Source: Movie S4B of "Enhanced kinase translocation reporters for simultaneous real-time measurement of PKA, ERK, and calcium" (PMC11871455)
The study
The authors build fluorescent reporters that shift between nucleus and cytoplasm according to kinase activity, and test them in live cells with activators and inhibitors of PKA and ERK.

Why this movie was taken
HEK293 cells stably co-express a PKA reporter (ePKA-KTR1.2/tdTomato), an ERK reporter (eERK-KTR1.2/emiRFP670) and an ER marker (ER/mTagBFP2). Only the ERK reporter is shown here, in orange. By design it is nuclear when ERK activity is low and cytoplasmic when it is high. Single panel, widefield, 20x objective, 37 °C, one image per minute; clock in h:min:s, 0 to 98 min. Stated additions, cumulative: forskolin (Fsk, activates PKA) at 3 min, EGF (growth factor) at 23 min, H89 (PKA inhibitor) at 43 min, VX11e (ERK inhibitor) at 68 min; the figure legend instead gives 50 and 75 min for the last two. On-screen text names the drugs present. Scale not given.

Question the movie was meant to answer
Does the ERK reporter's distribution between nucleus and cytoplasm change after each addition, and if so, how and how fast?

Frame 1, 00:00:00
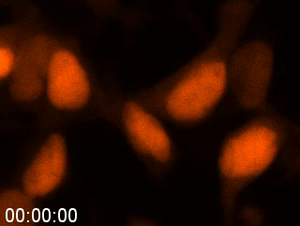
These HEK293 cells are resting with low ERK activity. In most of them eERK-KTR is concentrated in the nucleus, which stands out as a smooth, bright oval, while the cytoplasm and its tapering processes are only faintly visible.

The reporter carries an ERK docking site plus import and export signals that ERK phosphorylation tunes. In KTRs generally, the unphosphorylated protein is imported and held in the nucleus. Phosphorylation weakens import and favours export through CRM1, and phosphatases reverse this. Its distribution is therefore a running balance between kinase and phosphatase, delayed by the minutes that nuclear transport takes.

No drug has been added yet, so this is the baseline. EGF should drive ERK through EGFR, Ras, Raf and MEK, and VX11e should block ERK itself. Forskolin raises cAMP through adenylyl cyclase, and forskolin and H89 test whether PKA feeds into ERK, or whether the ERK reporter wrongly responds to PKA.

Brightness differs widely between cells, including a dim one beside the strongly labelled cells, probably because of expression level and focus. Activity must therefore be read from each cell's nuclear-to-cytoplasmic contrast. The bright nuclei leave ample room to detect export, but little to detect a further fall in ERK activity.

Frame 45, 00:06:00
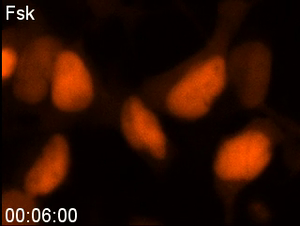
ERK activity stays low through the first three minutes of forskolin. eERK-KTR remains concentrated in the nuclei of the strongly labelled cells, and their cytoplasm and processes are as faint as at baseline, so no net export is visible.

Forskolin activates adenylyl cyclase directly, and in other cells cAMP usually rises and PKA switches on within a minute or two. PKA is therefore probably already active here, although this channel cannot show it. If so, PKA is neither driving ERK strongly nor phosphorylating the ERK reporter enough to expel it. Three minutes is short given the transport delay, so a slower response remains possible. PKA could also inhibit Raf-1, as it does in some cells, but a further fall in ERK would be hard to see from this baseline.

The cells shift slightly, and one large nucleus develops a shallow notch in its edge. Both changes began before the drug, so they are probably ordinary motility and nuclear deformation.

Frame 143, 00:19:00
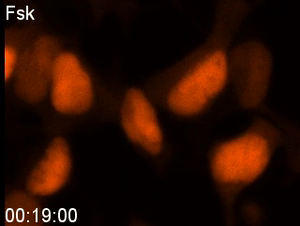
ERK activity stays low through 16 minutes of forskolin. eERK-KTR is still concentrated in the nuclei of the strongly labelled cells, and no cell's cytoplasm or processes have brightened. Some nuclei look marginally dimmer, but without a matching cytoplasmic gain this is more likely bleaching or focus than export.

The earlier reservation about a slow response now weakens. In other cells, KTRs typically relocate within several minutes to about a quarter of an hour, so a strong, sustained ERK rise should have shown by now. If forskolin has activated PKA as expected, PKA neither drives ERK strongly here nor pushes this reporter out of the nucleus by itself. A small change, or PKA inhibition of already low ERK, would still be missed. The reporter's ability to move in these cells also remains untested until EGF.

The nuclei keep shifting and reshaping slightly, including the notched one, while retaining the reporter, which fits ordinary motility.

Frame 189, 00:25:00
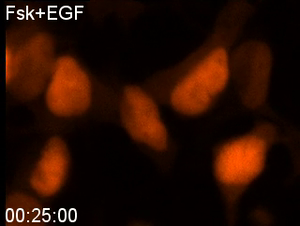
Two minutes after EGF, eERK-KTR is still mostly nuclear, so ERK signalling has not yet produced clear export. The central nucleus and its left neighbour have dimmed, and some cytoplasm and the upper process look slightly brighter, which could be the first reporter leaving. However, the dimming nuclei also broaden, while the lower right cell becomes more compact and brighter, so altered cell height or focus could explain much of this.

In other cells, EGFR activates ERK through Ras, Raf and MEK within minutes, and the reporter must then be phosphorylated and exported. ERK may therefore already be rising ahead of what its reporter shows.

Nuclear positions and outlines change little in the last minutes of forskolin alone, then shift noticeably within about a minute of EGF. EGF can remodel actin and adhesion this fast through Rac and PI3K, but the disturbance of adding liquid is an equally good explanation. Sustained nuclear loss with matching cytoplasmic gain would distinguish export from these shape changes.

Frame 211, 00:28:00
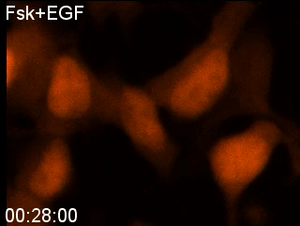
EGF has now switched on ERK strongly enough to drive eERK-KTR out of the nucleus. From about three minutes after EGF, nuclei dim minute by minute while their own cytoplasm brightens, most clearly in the upper process, the bridge between the left and central cells, and the lobe of the lower right cell. Nuclear positions barely change, so this matched exchange fits export better than focus or bleaching, and suggests that some of the slight dimming at two minutes was early export.

Nearly all cells respond together, as expected when EGF reaches them all at once. Phosphorylation is probably weakening import and favouring CRM1 export. The shift is still partial: the strongly labelled nuclei remain brighter than their cytoplasm, while the dim cell's nucleus has almost blended in.

The reporter can clearly move in these cells, which strengthens the negative forskolin result. If PKA is active, it does not prevent EGF from activating ERK, though it could still dampen the response.

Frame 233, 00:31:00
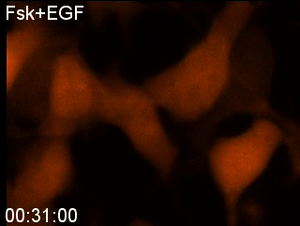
Sustained ERK activity is still shifting eERK-KTR from nucleus to cytoplasm, and eight minutes after EGF most cells have lost most of their nuclear contrast. Each minute the nuclei dim while the cytoplasm gains. The cell with the upper process is now almost even from nucleus to process, and the bridge beside the left cell has brightened to nearly match the elongated nucleus next to it. Outlines barely move, which strengthens export over shape change.

ERK phosphorylation is probably still outpacing the phosphatases, so exported reporter is not re-imported. In widefield, cytoplasm above and below the nucleus adds to its signal, so even brightness may already mean a nucleus poorer in reporter than its surroundings.

Cells differ in extent: the left nucleus remains distinguishable, whereas the dim cell's nuclear area now looks no brighter than its edge. This could reflect signalling strength, reporter level or cell thickness. PKA, if active, is not preventing a strong response, and no plateau or adaptation is evident yet.

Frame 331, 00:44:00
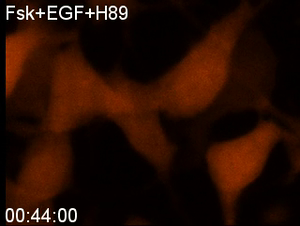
ERK stays active through the rest of the EGF period, and eERK-KTR approaches a new steady distribution in most cells. The left nucleus, the clearest holdout at 31 min, fades into its cytoplasm by about 35-37 min. Export even passes evenness: at about 36 min the dim cell's nucleus, and faintly that of the cell with the upper process, look darker than the cytoplasm around them. From about 37 to 42 min most cells change little, so export and import have probably come into balance roughly 14 minutes after EGF.

The cell with the upper process is the exception. From about 37 to 42 min its nucleus brightens by roughly 12% while the cytoplasm on its flank fades, so reporter is probably already returning before H89. Early adaptation in one cell would explain this: in PC-12 cells, sustained EGF gives transient ERK activity in some cells and sustained activity in others (PMC4670727). A shape change could contribute.

H89 has been present for about a minute, as the on-screen label supports. Several nuclei brighten slightly while the cytoplasm of the left cell and the cell with the upper process dims. This could be the first re-import, but cells stepping together in one image could also reflect liquid addition or focus. The lower right cell's upper edge begins to pull back.

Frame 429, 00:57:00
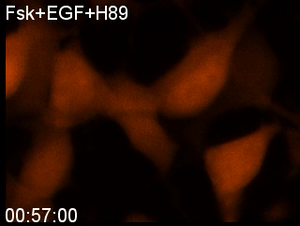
ERK activity falls through this interval, and eERK-KTR returns gradually to nuclei in most cells. The return starts within a minute or two of the H89 label and runs on without a clear pause. By 57 min the left nucleus has gained about 20% while the cytoplasm below it has lost about a third. The cell with the upper process regains most of its nuclear oval by about 49 min and then nearly levels off. The elongated cell's nucleus begins to stand out from its tip, and the dim cell's dark nuclear area fills in as its rim fades. Nuclear gain with cytoplasmic loss makes re-import a better explanation than focus. The compact lower right cell is the exception: its upper extension retracts, but its nuclear region gains almost nothing.

Phosphatases are probably gaining on ERK. The early onset fits the 43 min label better than the legend's 50 min. In the companion channel of the same cells, the PKA reporter also starts back towards nuclei over these minutes, so H89 is acting on PKA signalling. That coincidence does not show that PKA supports ERK. H89 also inhibits other kinases, including RSK1 and ROCK2 strongly and MEK2 by about half at 10 µM in vitro (PMC6391403). EGF adaptation also fits, since one nucleus was refilling before H89. If PKA had mainly been restraining Raf-1, its inhibition should have raised ERK instead; no further export appears.

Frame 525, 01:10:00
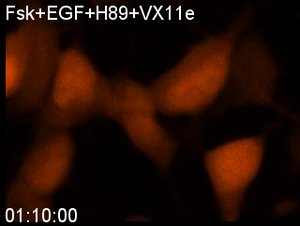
ERK activity keeps falling under H89, and most of this interval's return of eERK-KTR to nuclei comes before VX11e. From 57 to 67 min the left cell's nucleus-to-cytoplasm ratio rises from about 1.5 to 2.5 as its nucleus brightens and its lower cytoplasm fades. The elongated cell by the bridge also regains a visible nucleus, now about twice as bright as its tip, and the dim cell's core brightens. The process of the cell with the upper process dims and thins. All this precedes the VX11e label, so H89 or EGF adaptation remains the likely cause.

In the first image labelled VX11e, at 69 min, several nuclei brighten together by a few percent, most clearly in the lower right, elongated and dim cells. The lower right cell also looks rounder, with its upper extension gone. ERK block would leave phosphatases unopposed, so import would win. In a companion experiment where VX11e followed EGF alone, nuclei began refilling within about two minutes, so an early effect is plausible. However, a small step completed in one image, followed by little change at 70 min, could equally come from liquid addition or focus.

Recovery is still incomplete in every strongly labelled cell. The label already naming VX11e argues against the legend's 75 min.

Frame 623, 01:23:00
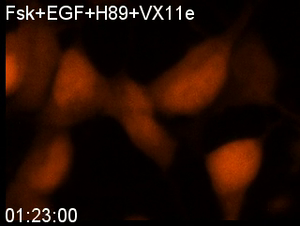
With VX11e present, ERK activity appears to stay low or fall a little further, and eERK-KTR continues a slow, uneven re-import, more slowly than in the ten minutes before VX11e. The clearest gain is in the lower left cell, whose nucleus sharpens and brightens as its surrounding cytoplasm fades; one side of that nucleus is indented, as it already was under forskolin alone. The compact lower right cell becomes more centrally bright while it shrinks further, so rounding up could add to its brightness. The elongated and dim cells keep the nuclear contrast they had regained. The left nucleus changes little, though its cytoplasm fades slightly, and the process of the upper-process cell dims a little more.

No new step follows 75 min, the legend's time for VX11e. If H89 or EGF adaptation had already lowered ERK, VX11e would have had less left to inhibit. Nuclear contrast nevertheless remains well below baseline. In a companion experiment, VX11e after EGF alone restored roughly baseline contrast within about 20 minutes, so slow import by itself explains this shortfall less well than residual ERK activity, cell shape or lasting drug effects. Because the drugs are cumulative, VX11e's own contribution cannot be isolated here.

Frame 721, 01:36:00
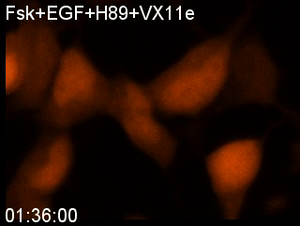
ERK activity now appears to have settled at a low level, with eERK-KTR close to a new balance between import and export. Over these 13 minutes most cells hold their distribution: the left nucleus stays clear of its bridge with contrast slipping slightly, the elongated nucleus remains more than twice as bright as its tip, and the compact lower right cell remains brightest centrally. The dim cell keeps the nuclear core it regained earlier. The lower left nucleus becomes slightly more sharply set off from its cytoplasm, and the indentation along one side deepens. That indentation was already present before this interval, so continued nuclear reshaping or focus may explain the sharper edge as well as further import.

Nuclear contrast is still below baseline almost 30 minutes after the VX11e label; in the left cell the ratio is about 2.7, against about 8 just before EGF. Because transport takes minutes, slow import alone is now a weaker explanation. Residual ERK activity, altered cell shape, or lasting effects of the combined drugs on phosphatases or transport are possible. In this movie, EGF gives the one fast, clear response, forskolin gives none, and the gradual reversal cannot be assigned to H89, VX11e or EGF adaptation alone.

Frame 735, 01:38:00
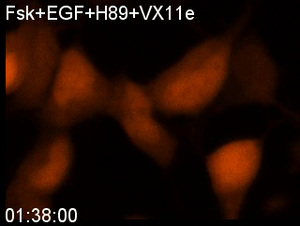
The ERK reporter does not visibly redistribute over these last two minutes. eERK-KTR stays moderately nuclear in the left, elongated, lower left and compact lower right cells, and the dim cell keeps its faint nuclear core. The nucleus and process of the cell with the upper process also hold their brightness.

Two minutes is short for nuclear transport, so this interval is weak evidence alone. Following the quiet 13 minutes before it, it fits import and export near balance, with low remaining ERK activity or little phosphorylated reporter left to reset. The movie therefore ends without full return to the baseline contrast. In a companion experiment, VX11e after EGF without H89 did restore roughly baseline contrast, so the reporter itself can recover. Following EGF with forskolin alone for as long as this movie would show how much of the partial return is adaptation rather than H89 or VX11e.

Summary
The ERK reporter eERK-KTR shuttles continuously between nucleus and cytoplasm. ERK phosphorylation should weaken import and favour export, while phosphatases reverse this, so its distribution reports ERK activity after a transport delay. At rest, the HEK293 cells held it mainly in their nuclei, and 20 minutes of forskolin caused no clear export, although the PKA reporter in the same cells left the nuclei over that time in the companion channel. EGF at 23 min presumably activated ERK through EGFR, Ras, Raf and MEK. Two minutes later export was ambiguous. From about 26 min nuclei dimmed while cytoplasm brightened, and by 31 min most nuclear contrast was gone. Most cells levelled off at about 37 min and stayed dispersed to 42 min, but the cell with the upper process began refilling its nucleus at about 37-39 min. In most cells return began within a minute or two of the H89 label and progressed gradually, including a marked rise from 57 to 67 min in the left cell. After VX11e at 68 min a small step was followed by slow, uneven change, then near balance. At 98 min nuclear contrast was still below baseline, which suggests a partial reset.

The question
The movie answers this partly. The left cell's nucleus-to-cytoplasm ratio illustrates the course. Forskolin produces no clear redistribution (about 11 at 0 and 8 at 23 min, without clear cytoplasmic gain). EGF clearly drives export: visible within 3-5 minutes, large by 8 and near plateau at about 14 (ratio about 3.0 at 28, 1.8 at 31 and 1.1 at 37-42 min). After H89, return starts within a minute or two and is gradual (1.5 at 57, 2.5 at 67 min). After VX11e, a small early step and slow change follow (2.7 at 70, 2.9 at 83, 2.7 at 98 min). The later drugs' separate effects are unresolved. Additions are cumulative, one cell reversed before H89, and a companion movie with EGF then forskolin also shows partial return before any H89 or ERK inhibitor. In another companion movie, VX11e after EGF alone acts within about two minutes and restores roughly baseline contrast, so VX11e can act fast; here most of the return preceded it.

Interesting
1. Cells differ in when they reverse: the cell with the upper process began refilling its nucleus before H89, the left cell kept its nucleus empty until about 42 min, and the lower right cell regained little. In PC-12 cells, sustained EGF gives transient ERK activity in some cells and sustained activity in others (PMC4670727). I am fairly sure of the difference, but not its cause, since thickness and shape affect widefield contrast. Confocal ratios with a nuclear marker, compared with phospho-ERK staining, would test it.

2. The lower right cell's upper extension retracts from about 42 to 66 min, leaving a compact body that keeps shrinking. H89 strongly inhibits ROCK2 in vitro (PMC6391403), so altered adhesion or contractility is possible. The retraction is clear; a drug cause is a guess from one cell, and it starts at about the time of addition. Vehicle additions, a more selective PKA inhibitor and actin imaging would help.

3. The lower left nucleus is indented on one side by about 13-23 min, before EGF, and the indentation is deeper once reporter has returned. Cytoskeletal pressure or a neighbouring organelle might indent it. I am moderately sure of the shape and unsure of the cause, because reporter distribution and focus also define the outline. Lamin and microtubule labels in confocal stacks would test it.

